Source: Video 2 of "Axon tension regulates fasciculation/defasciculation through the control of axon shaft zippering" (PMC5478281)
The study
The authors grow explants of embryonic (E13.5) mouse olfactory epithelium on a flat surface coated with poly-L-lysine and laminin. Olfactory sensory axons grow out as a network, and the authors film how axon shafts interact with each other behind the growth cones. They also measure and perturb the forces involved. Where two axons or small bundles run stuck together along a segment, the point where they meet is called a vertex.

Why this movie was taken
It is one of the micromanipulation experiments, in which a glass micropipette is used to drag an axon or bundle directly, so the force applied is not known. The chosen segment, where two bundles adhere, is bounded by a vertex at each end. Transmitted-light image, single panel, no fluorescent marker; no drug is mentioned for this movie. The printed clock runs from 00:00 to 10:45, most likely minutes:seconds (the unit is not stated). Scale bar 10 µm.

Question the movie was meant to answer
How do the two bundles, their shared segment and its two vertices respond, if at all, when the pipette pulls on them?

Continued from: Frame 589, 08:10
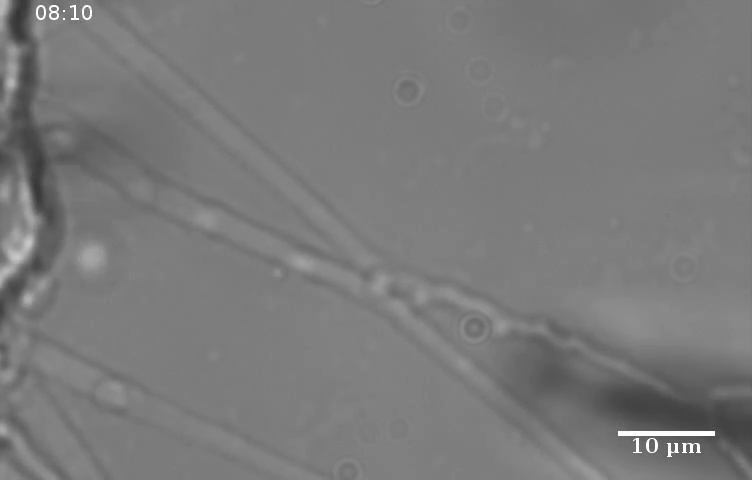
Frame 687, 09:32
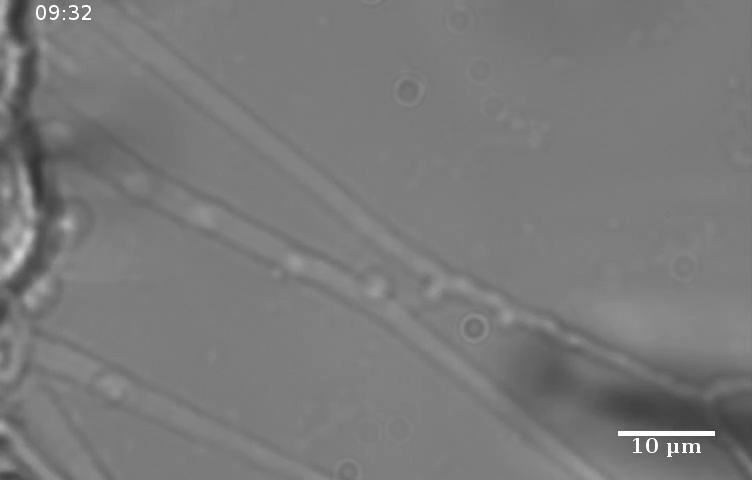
The main shafts of the two bundles have now parted, with no resolvable pull from either pipette. Contact persists until about 08:37, opens by roughly 08:50, and the gap then widens gradually to 09:32. At most a faint, out-of-focus band crosses it, so a thin tether or fine axon could still join them.

The parting reveals the wiring. The untouched proximal arm runs into the wavy distal arm, while the formerly held proximal arm bends into the straight distal one. So the main bundles probably touched without crossing, the two pipettes had held different bundles, and the earlier alignment of the two untouched arms reflected tension passing across the contact between them. Exchange of axons between bundles cannot be excluded.

A small stub on the bundle with the wavy arm moves about 1.6 µm distally, whereas the swelling and bumps, all on the other bundle, creep roughly 0.4–0.7 µm, mainly toward the explant. The distal arm also loses most of its ripples. Axonal contraction or elastic recovery probably took up this slack and drew its bundle distally, and tension straightening both bundles then overcame most of the remaining adhesion. Permanent entanglement of the main shafts is now unlikely.

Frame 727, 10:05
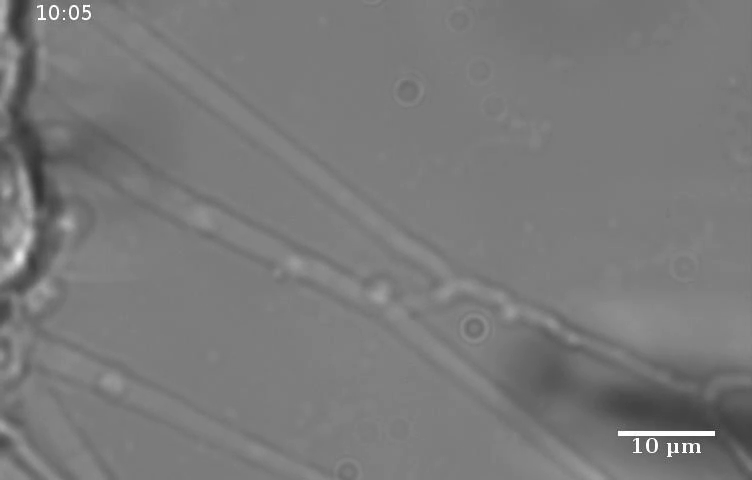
The separated bundles keep drifting apart, but only slightly, and they may still be joined by a thin remnant. The stub on the side of the bundle that ends in the wavy distal arm, facing its former partner, shifts about 1 µm distally and becomes a clearer side spur. The swelling on the other bundle moves about 0.5 µm the same way, leaving the two some 6 µm apart.

The shaft now bends more sharply where the spur leaves it, and a very faint strand seems to run from the spur to the other bundle just beyond the swelling. A membrane tether or a single fine axon shared between the bundles would explain both. Residual slack, or a stub of membrane left by peeling, could also produce the kink.

Beside the spur the distal arm remains arched, so its slack is not fully taken up. Neither shaft is drawn back into contact, so re-zippering is not occurring.

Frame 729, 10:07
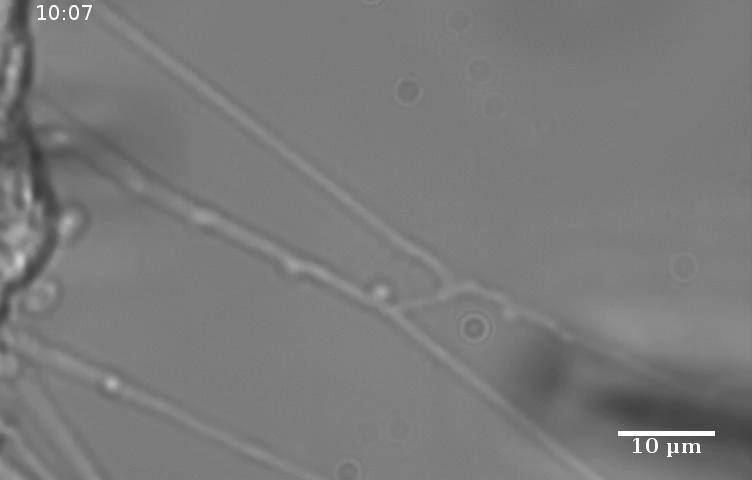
The network hardly moves in these two seconds, but refocusing onto the axons shows that the bundles are still linked. A continuous strand about 5–6 µm long, thinner than either main shaft, runs from the spur on the arched bundle to its former partner just beyond the swelling. This confirms the remnant suspected at 10:05: the main shafts parted, but a connection survived.

Both shafts bend where the strand joins them, so it probably bears some tension and resists further parting. It merges smoothly with the wavy distal arm, which makes a fine axon passing between bundles plausible, so not every axon need follow the wiring of the main shafts. A stretched membrane tether would also fit.

The swelling shifts by no more than about 0.2 µm. The outer distal arm fades in this plane while other axons sharpen, suggesting it still lies raised off the substrate.

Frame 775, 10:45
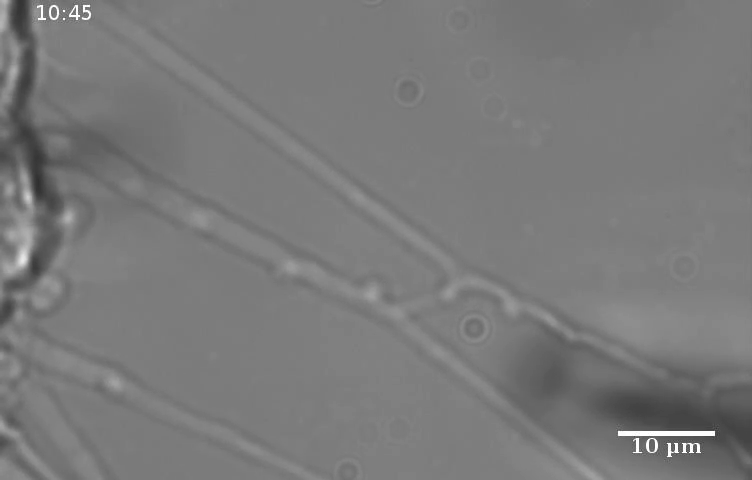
The bundles end the movie mostly unzipped but still linked by the thin strand, which fades without visibly breaking as focus rises. It remains about 5–6 µm long and neither shaft is drawn back along it, so residual adhesion or slack has not produced re-zippering.

Meanwhile the swelling reverses, creeping about 1 µm toward the explant, mostly after 10:27. The nearest bump follows by about 0.5 µm and the farthest barely moves, while the strand's attachment stays put. This graded movement probably reflects contraction of that arm, though it could also be transport or slippage of material along the shaft.

The higher focus brings the other bundle's distal arm out sharply while its neighbours blur, confirming that it is raised. It continues intact past the defocused pipette to an apparent fork or crossing. Its arch and ripples persist more than three minutes after release, so contraction has not absorbed all the slack. Overall, the vertex was mobile, but its response was delayed and slow, consistent with tension working against adhesion with friction.

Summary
Olfactory sensory axons behave as taut cables: adhesion between shafts favours zippering, tension in the diverging arms favours peeling. At 00:00 two bundles shared a segment of about 17 µm. The distal pipette caught an arm at 00:15 and opened its fork, but the segment held. Between 00:48 and 01:45 the proximal pipette displaced an arm at the other fork, swinging it back and forth; the segment then measured 12–14 µm. With both pipettes still, the proximal vertex began creeping from about 02:33, roughly 2 µm by 03:47, then slid at about 2.5–3 µm per minute from about 04:20, leaving 2–3 µm of contact by 07:15. New pulls at 07:17–07:20 dragged the junction; when the distal arm came off the glass at 07:22, the junction sprang back. With both bundles free, the main shafts parted around 08:37–08:50, though a thin strand still joined them at 10:45. Tension probably drove the peeling, with friction or slow bond breakage setting its pace. In such explants, tension near 1 nN and adhesion near 100 pN have been measured, and induced zippering runs at 1–3 µm per minute [PMC4699001].

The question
The movie answers this partly. Manipulation was followed by shortening of the shared segment from about 17 µm (00:00) to 12–14 µm (01:45), 11–12 µm (03:47), about 5 µm (06:30), 2–3 µm (07:17, 08:03) and finally parted shafts (10:45). The proximal vertex clearly slid towards the distal fork; the distal vertex was mainly displaced along with the bundles and showed no clear sliding of its own. The shafts bent, slackened and recoiled without visible breakage. Causation is less certain: most peeling came minutes after the pulls, the final parting after release, and no unpulled control is shown. Unknown force, a shift of the culture and focus changes prevent any measurement of adhesion or tension.

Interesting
1. A strand of 5–6 µm links the parted bundles (clear at 10:07, still present at 10:45). It could be an axon exchanged between bundles or a stretched membrane tether. Its presence is fairly certain, its identity unknown. Sparse axon labelling, tubulin staining or electron microscopy would distinguish them.

2. Before parting, the two untouched arms lined up through the junction (about 44° and 38° at 06:30) while the other distal arm was wavy, yet the main shafts later proved to belong to different bundles. Tension may have crossed the short contact through adhesion, friction or the linking strand. The alignment and later wiring are clear, the force path a guess. Labelling one bundle and tracking marks along both shafts during a calibrated pull would test this.

3. Peeling became visible about 90 seconds after the proximal pipette stopped, and sped up about two minutes later. Slowly recovering tension, or slow bond turnover, could explain this. The delay is well supported, the mechanism not. Calibrated force steps, with and without adhesion-blocking antibodies, would separate them.

